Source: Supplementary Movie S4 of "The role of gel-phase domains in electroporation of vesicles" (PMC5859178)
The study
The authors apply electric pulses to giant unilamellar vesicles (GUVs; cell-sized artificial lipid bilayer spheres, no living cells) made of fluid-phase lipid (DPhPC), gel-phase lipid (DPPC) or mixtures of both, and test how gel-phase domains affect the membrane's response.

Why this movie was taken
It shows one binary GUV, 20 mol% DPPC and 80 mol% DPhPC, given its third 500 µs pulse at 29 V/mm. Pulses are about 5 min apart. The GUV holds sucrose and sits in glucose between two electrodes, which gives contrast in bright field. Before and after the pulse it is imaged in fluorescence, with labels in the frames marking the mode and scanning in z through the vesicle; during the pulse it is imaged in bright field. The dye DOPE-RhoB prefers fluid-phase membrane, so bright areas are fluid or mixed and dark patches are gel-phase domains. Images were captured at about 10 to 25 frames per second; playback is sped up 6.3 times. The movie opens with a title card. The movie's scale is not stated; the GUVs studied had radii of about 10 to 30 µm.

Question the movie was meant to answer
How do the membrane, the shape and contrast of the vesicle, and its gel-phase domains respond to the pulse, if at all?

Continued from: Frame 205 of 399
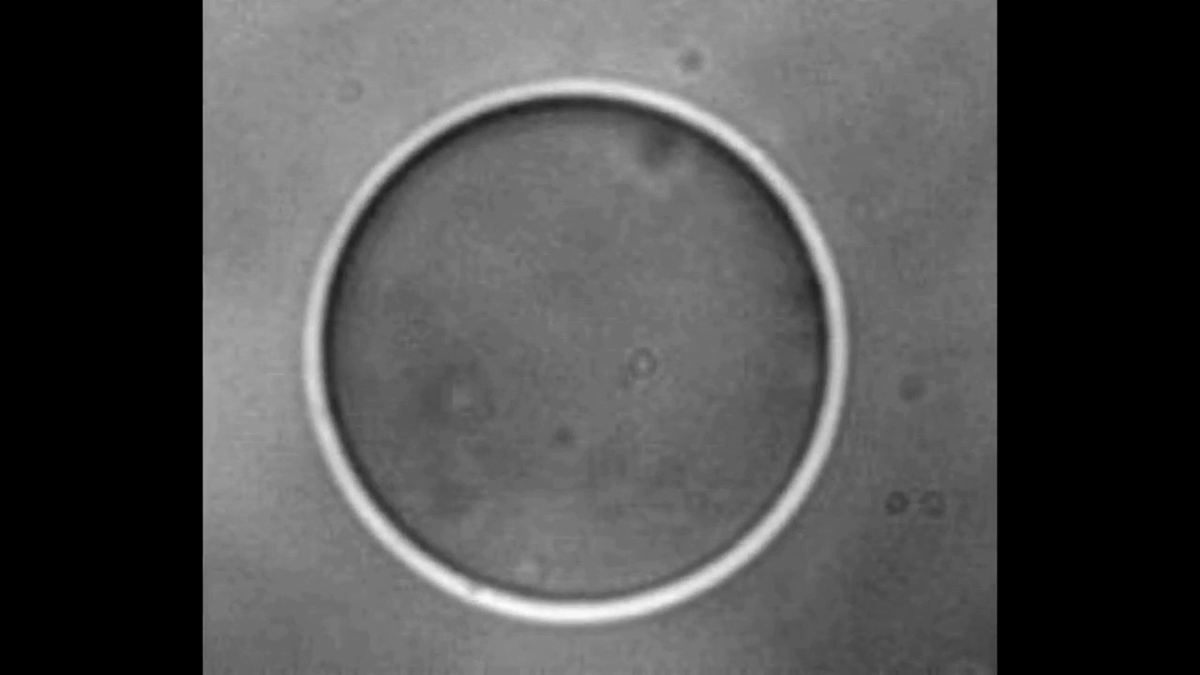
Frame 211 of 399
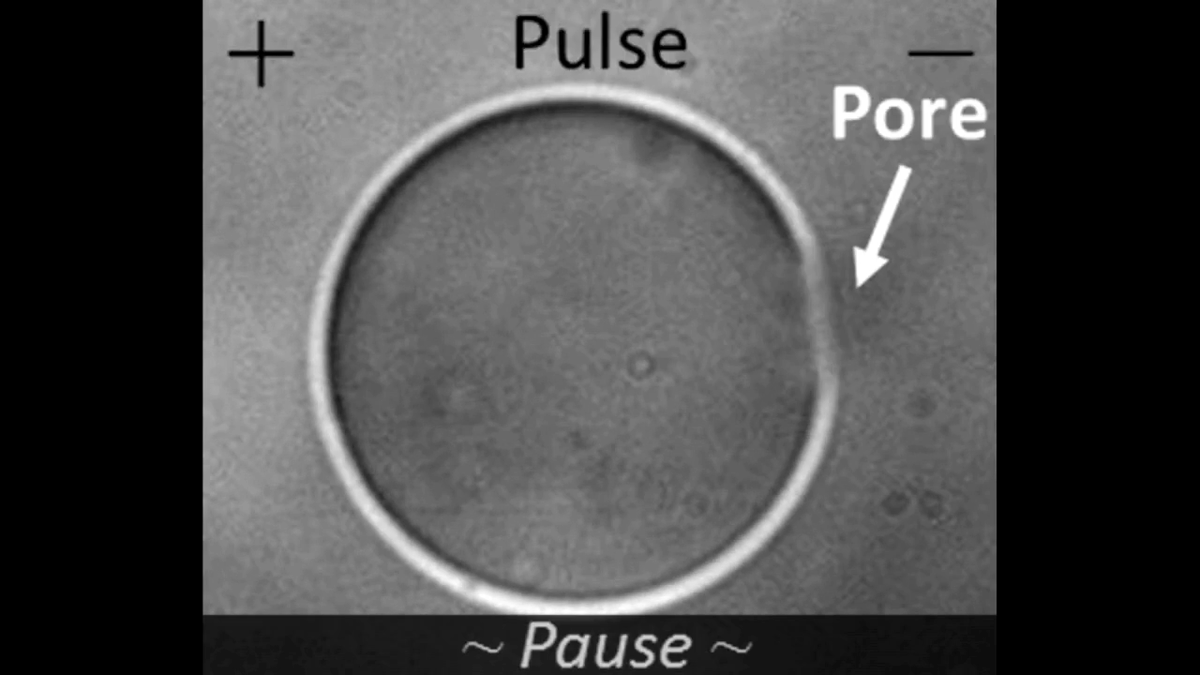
The third pulse has breached the barrier: a micrometre-scale pore opens in the membrane facing the negative electrode. The round contour flattens there, its sharp halo fades over a stretch about a quarter of the vesicle's diameter, centred roughly 10° off the pole, and a dark haze appears just outside, probably a jet of sucrose pushed out by membrane tension. Unlike the gaps in DOPE-RhoB, this break shows in bright field and coincides with leakage, so it is not simply a gel domain.

The vesicle has also shrunk. Away from the pore its circle is 1.5% narrower than before the pulse, or about 3% less membrane area and 4–5% less volume for a sphere. Membrane may have been lost at the pore, as porated GUVs elsewhere shrink (PMC6544639), or stretched membrane may have relaxed.

The electrodes lie in the image plane, so the pore sits where field-induced voltage peaks, yet the opposite pole stays intact. In cells, too, one pole often porates more, though which one varies (PMC8588460). Whether the pore began in fluid membrane or at a gel edge is hidden.

The pore image is held, so its persistence is not its lifetime. The image shown just before it is probably out of order: its vesicle is closed but already smaller, and the free particle outside has already drifted past its position in the pore image. If so, the pore had closed by the next recorded image.

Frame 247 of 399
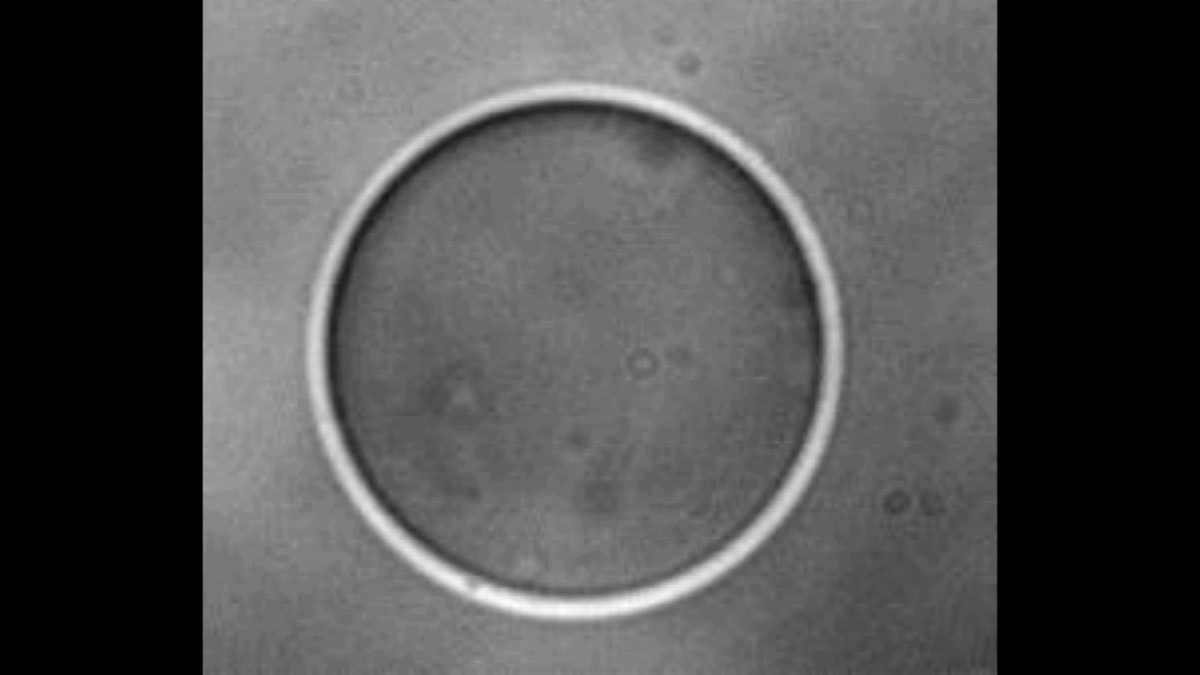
The vesicle has resealed its pore and become a closed sphere again. Once the held image gives way to new recording, the side facing the negative electrode is round, its halo is continuous across the former gap, and the sucrose haze outside has dispersed. Line tension, the energy cost of lipids bent around an exposed pore edge, probably pulled the rim shut as leak-out relaxed membrane tension. Closure was not itself seen. The closed, smaller vesicle shown just before the pore matches this one in size and in the place of the outside particle, so it very probably belongs here, and the pore lasted less than the gap between recorded images. In other phosphatidylcholine vesicles such pores last about 50 ms (PMC8188222).

Such quick healing suggests that the pore was bordered mainly by fluid DPhPC able to flow into the gap; in gel membranes, high viscosity slows or prevents closure. A small gel domain at the edge remains possible.

The vesicle is equally wide in both directions but does not regain its former width: the 1.5% narrowing stays, while the local flattening has gone. About 3% of membrane area has therefore been lost, folded out of sight, or was elastic stretch now released. The lumen stays darker than the bath, so its remaining sugar changed little, although submicroscopic leaks cannot be excluded. Whether the gel domains rearranged must await fluorescence.

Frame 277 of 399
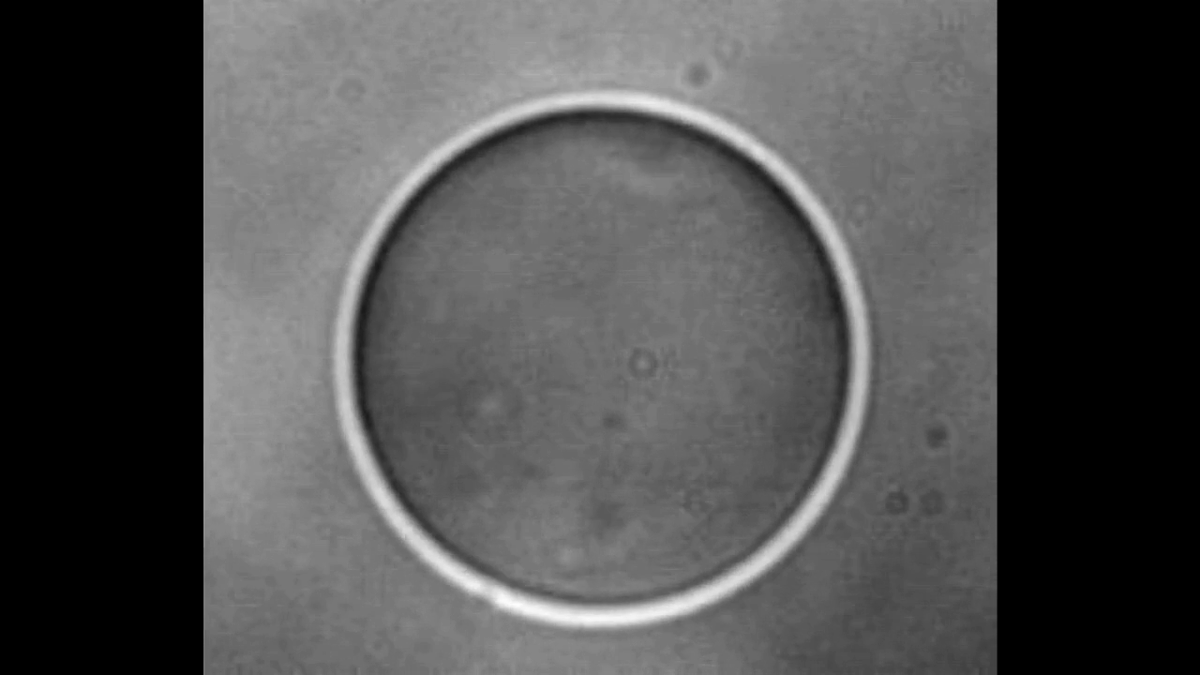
The vesicle stays sealed after its pulse, with no sign of a second opening or a delayed collapse. Its diameter holds within about 1%, equally in both directions, and the side facing the negative electrode stays smoothly round. The lumen keeps its sucrose contrast, so any leftover nanometre-scale pores are too few or too short-lived to mix the sugars noticeably over this interval. Very slow leakage cannot be excluded. The membrane shows no obvious undulations, so poration left little visible slack area.

The vesicle only drifts, by about 5% of its diameter. One faint body travels with it, consistent with enclosed or membrane-bound lipid, but the small ring over the lumen stays put like a pair outside, so it is probably dirt on the glass or optics. The notch on the lower rim, if it is the speck I called a passing particle, has largely kept pace with the vesicle and is more likely attached to the membrane.

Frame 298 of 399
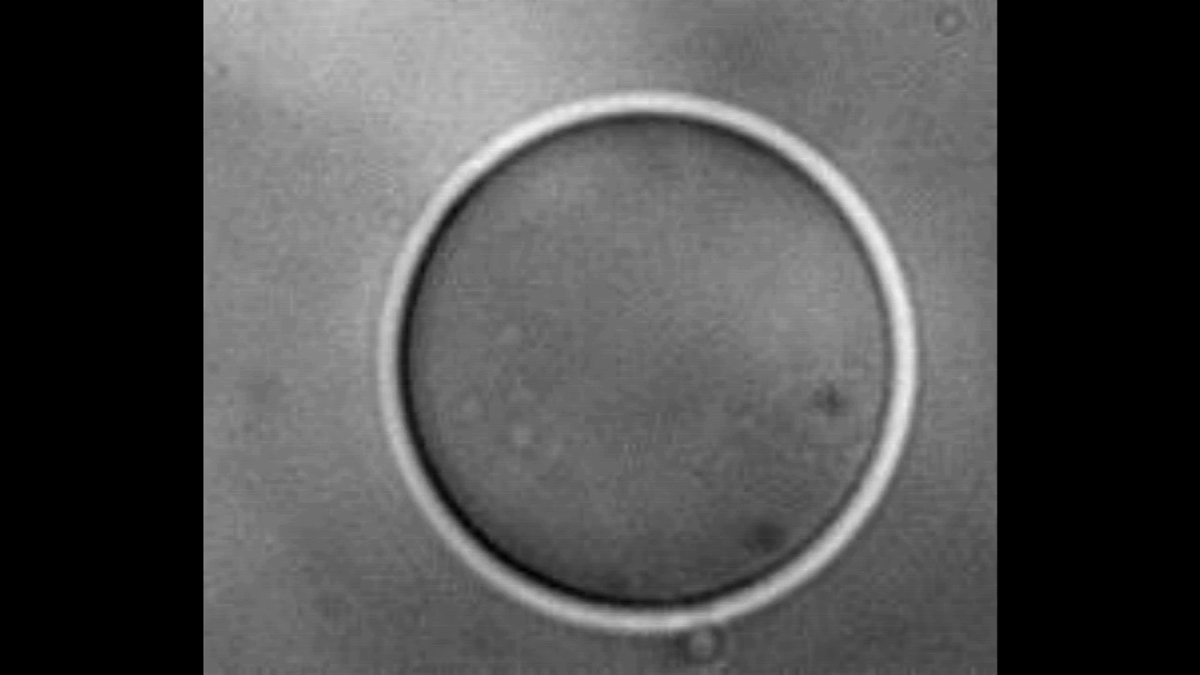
The vesicle has kept its barrier for about another minute after the pulse, so the healing was lasting. Its lumen remains darker than the bath inside an unbroken halo, and the side facing the negative electrode is still smoothly round. A micrometre-wide pore left open would probably let sugars mix within tens of seconds in a vesicle this size. The surviving contrast therefore rules out such a pore, although a few nanometre-scale defects could leak too slowly to show.

The diameter matches the earlier post-pulse value within about 0.5%, still about 1% below the pre-pulse one, with no folds or visible undulations. The small loss of area thus happened around the pulse and did not continue, and the membrane has not slackened.

The vesicle now sits about 9% of its diameter from its last position. The rings I attributed to dirt on the glass or optics are no longer in place, making fixed optical dirt less likely. The lower-rim notch is also gone, and a small ring-shaped body lies just outside; it could be the same body after rotation, or another particle. The gel map still needs fluorescence.

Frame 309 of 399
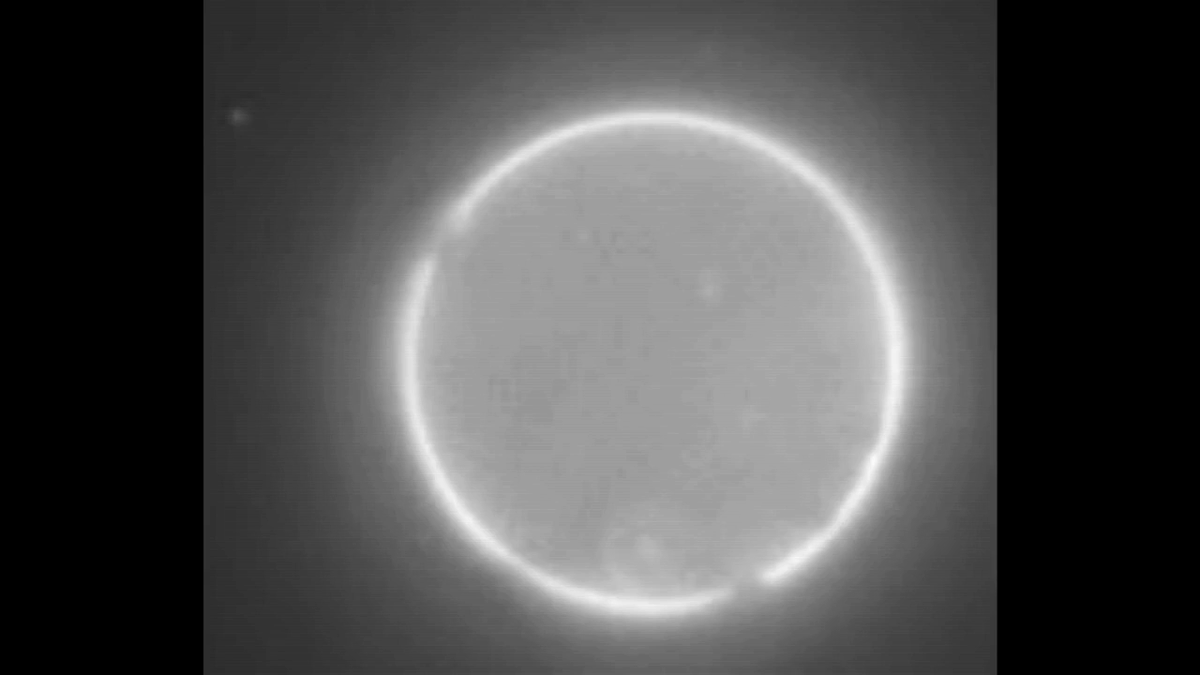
The vesicle has come through poration as a closed, two-phase bilayer, with its gel domains neither melted nor dispersed. Back in DOPE-RhoB fluorescence, the rim is round and mostly continuous, broken by two sharp gaps well apart, each roughly a fifth of the radius long. Bright field just before the switch showed an unbroken halo and retained sucrose contrast, so these gaps are very probably DPPC-rich islands rather than open pores. The last halo is still about 1% narrower than before the pulse, which fits a small, lasting loss of membrane area; this fluorescent slice is not yet sharply at the equator, so its width cannot test that.

A persistent gel phase is expected: a 500 µs pulse in a sugar solution should heat the membrane very little. One slice, after possible rotation, cannot show whether domains moved, or what phase lines the former pore.

The very bright attached body is absent here, perhaps out of focus, rotated away or shed. The ring-shaped body that jiggled beside the lower rim shows no DOPE-RhoB there, weakening the case that it is dye-rich lipid. The faint glow near that rim is probably defocused lipid.

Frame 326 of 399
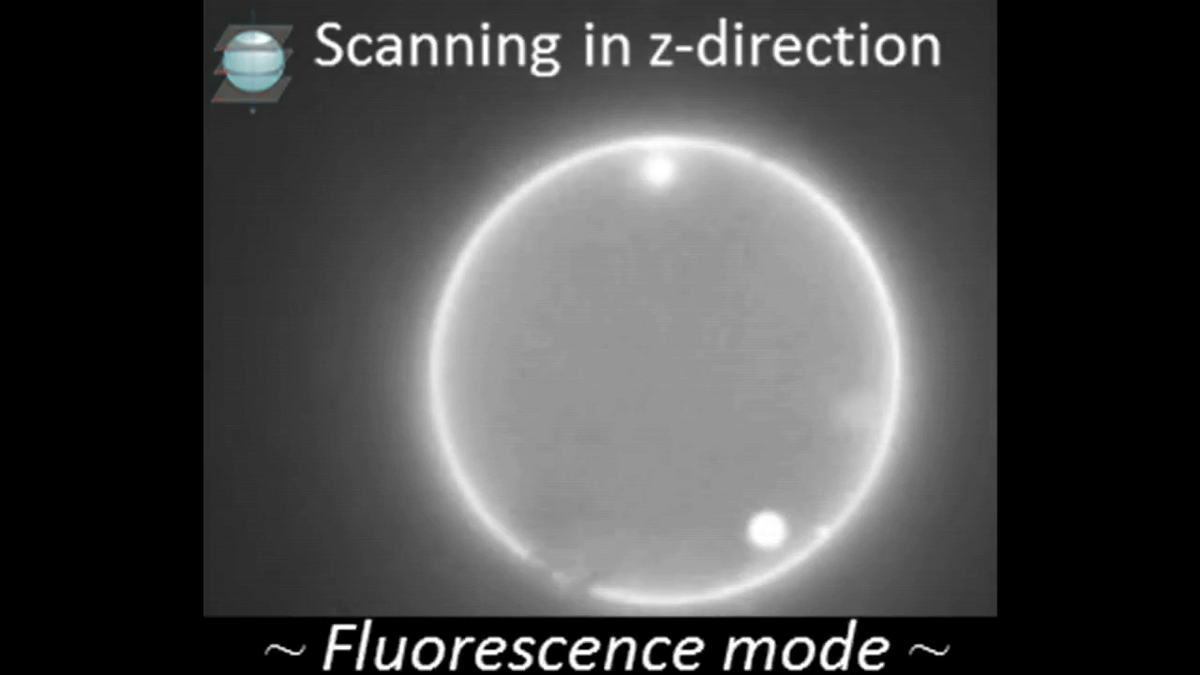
The vesicle has kept a patchwork of gel islands in fluid membrane on both sides of its equator, with no pore, but it is slightly smaller than before the pulse. Its circle first widens by about 3% as focus reaches the equator, then narrows to 92% of that width while staying round, so focus has moved roughly two-fifths of a radius beyond. The widest sharp rim is about 1.6% narrower than the widest before the pulse. This matches the loss in bright field and makes a focus effect unlikely: about 3% of the membrane area is missing.

One DOPE-RhoB gap fades to a dim stretch, sharpens again a little farther along the rim, then vanishes. This suggests an oblique gel domain or neighbouring islands, though slight rotation could contribute. The last slice cuts a wider gap holding bright fragments, resembling the strands between domains before the pulse, but not necessarily the same site.

An elongated body turns about a quarter-turn in place, probably tumbling freely in the lumen. Several bright bodies sharpen just inside the rim, one from the glow seen earlier, so that glow was defocused lipid. They may be enclosed or tethered; whether poration produced any is uncertain. Shedding is no longer needed to explain the missing bright body.

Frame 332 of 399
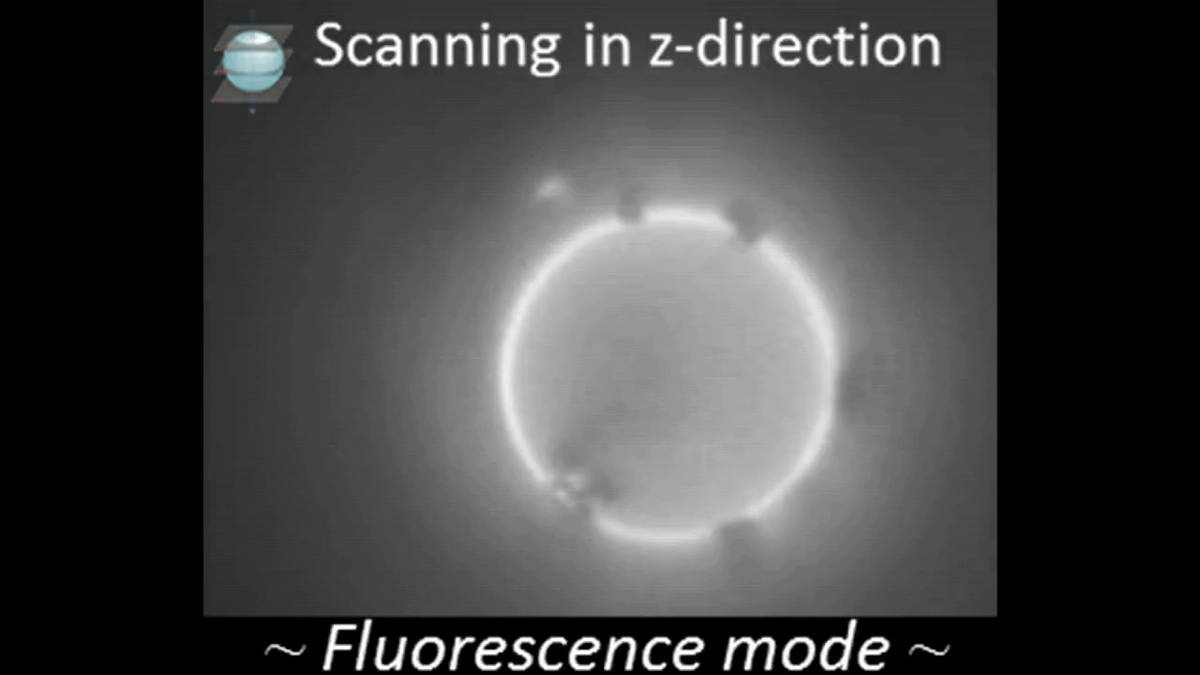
The healed vesicle still carries a gel-rich hemisphere, with ragged DPPC islands set in continuous fluid membrane. Its circle shrinks to about two-thirds of the equatorial width while staying round, so focus has moved roughly three-quarters of a radius off the equator; the vesicle has not shrunk.

The gel islands differ in extent. The wide, strand-filled gap and another on the lower flank persist through successive slices, so these domains are tall. A side gap closes as a dark, defocused patch is left just outside the rim, showing that this island ends nearer the equator. Two new gaps open on the top flank. DOPE-RhoB is now missing from about a seventh of the rim, much like the pre-pulse slice through a gel-rich hemisphere. That argues against large-scale mixing or loss of gel, though individual domains cannot be matched.

The upper bright body meets the rim as the slice narrows, so it lies against the inner membrane, attached or merely resting there.

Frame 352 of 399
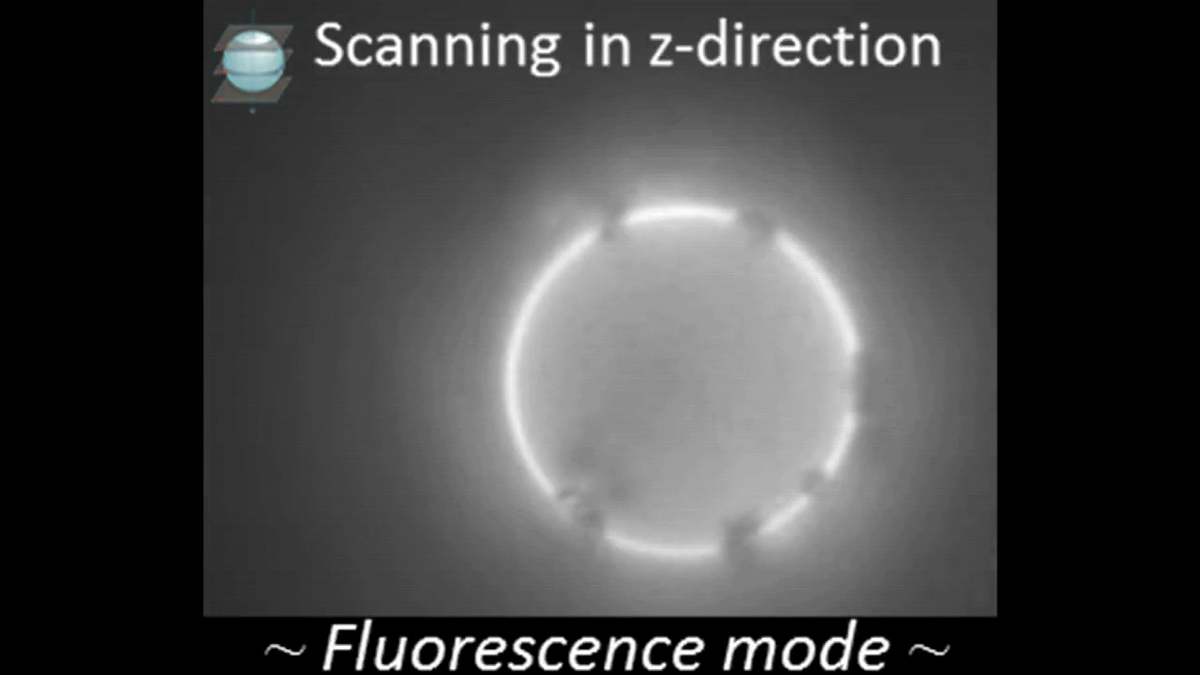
The healed vesicle carries branched gel islands near its far pole, and the scan now shows them face-on. One is a forked patch spanning roughly two-fifths of the vesicle radius; beside it, a hooked patch encloses a bright fluid inlet. That inlet explains the strands in the wide rim gap. Line tension would pull fluid domains into discs, so these arms indicate DPPC that is too viscous to relax, probably shaped by branching growth or by islands sticking together.

Focus passes the pole and returns, so the shrinking and re-widening outline is optical. Both islands reappear with similar shapes, and the closed side gap reopens as focus retreats, supporting stable gel rather than reversible pores. Several gaps now occupy about a fifth to a quarter of the rim, reflecting uneven gel distribution rather than growth.

Before the pulse, the pole at this end of the scan held one compact island, not this forked and hooked pair. The vesicle may have rotated and brought other membrane to the pole, so this difference does not show that gel rearranged, but it does show that the maps cannot be matched island by island.

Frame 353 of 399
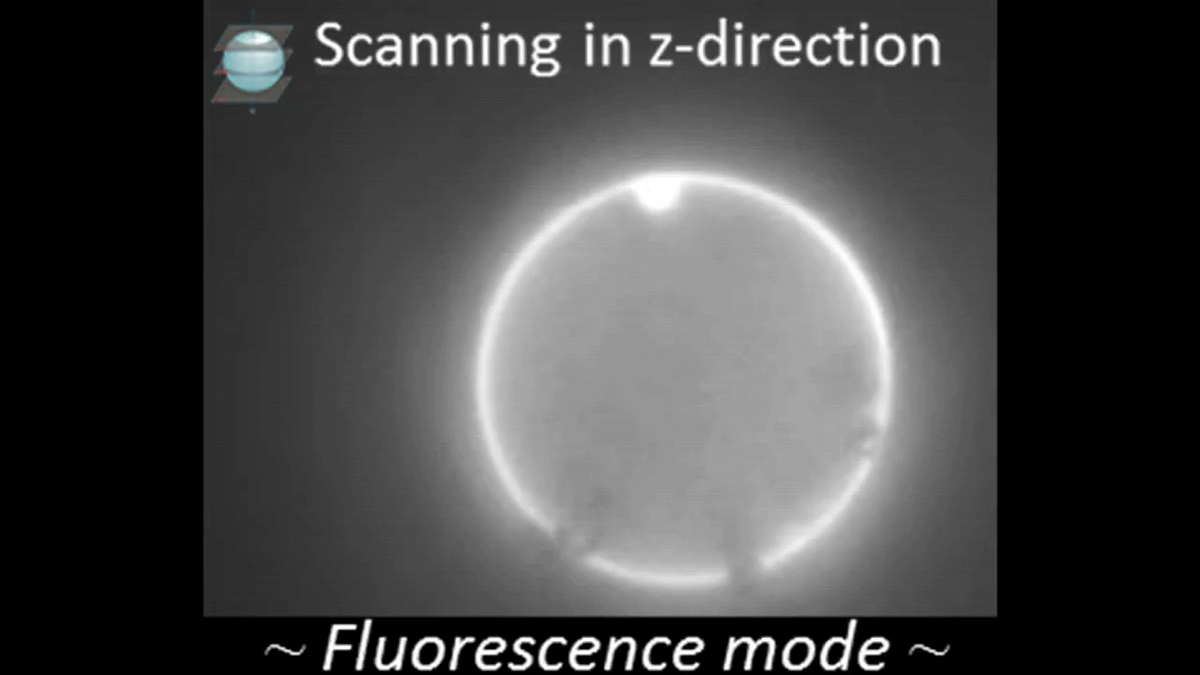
The healed vesicle keeps its size while focus steps back toward the equator, leaving several gel islands behind. Its circle widens by nearly a fifth in one frame yet stays round; real swelling on that scale would stretch the bilayer far beyond the few percent of area it normally tolerates before rupturing.

The two top islands are short, since DOPE-RhoB membrane now runs unbroken across both sites. The side island ends too: its rim gap closes, leaving a dim patch just inside the contour, as expected for gel nearer the pole and now out of focus. Three gaps persist on the lower half, one holding bright fluid fragments, and together occupy roughly a tenth of the rim. Gel thus seems concentrated toward this pole, with more continuous fluid membrane nearer the equator.

A very bright body sharpens against the inner face of the top membrane, supporting attachment there. It is probably dense or multilayered lipid, perhaps the body seen before the pulse, so nothing shows that poration made it.

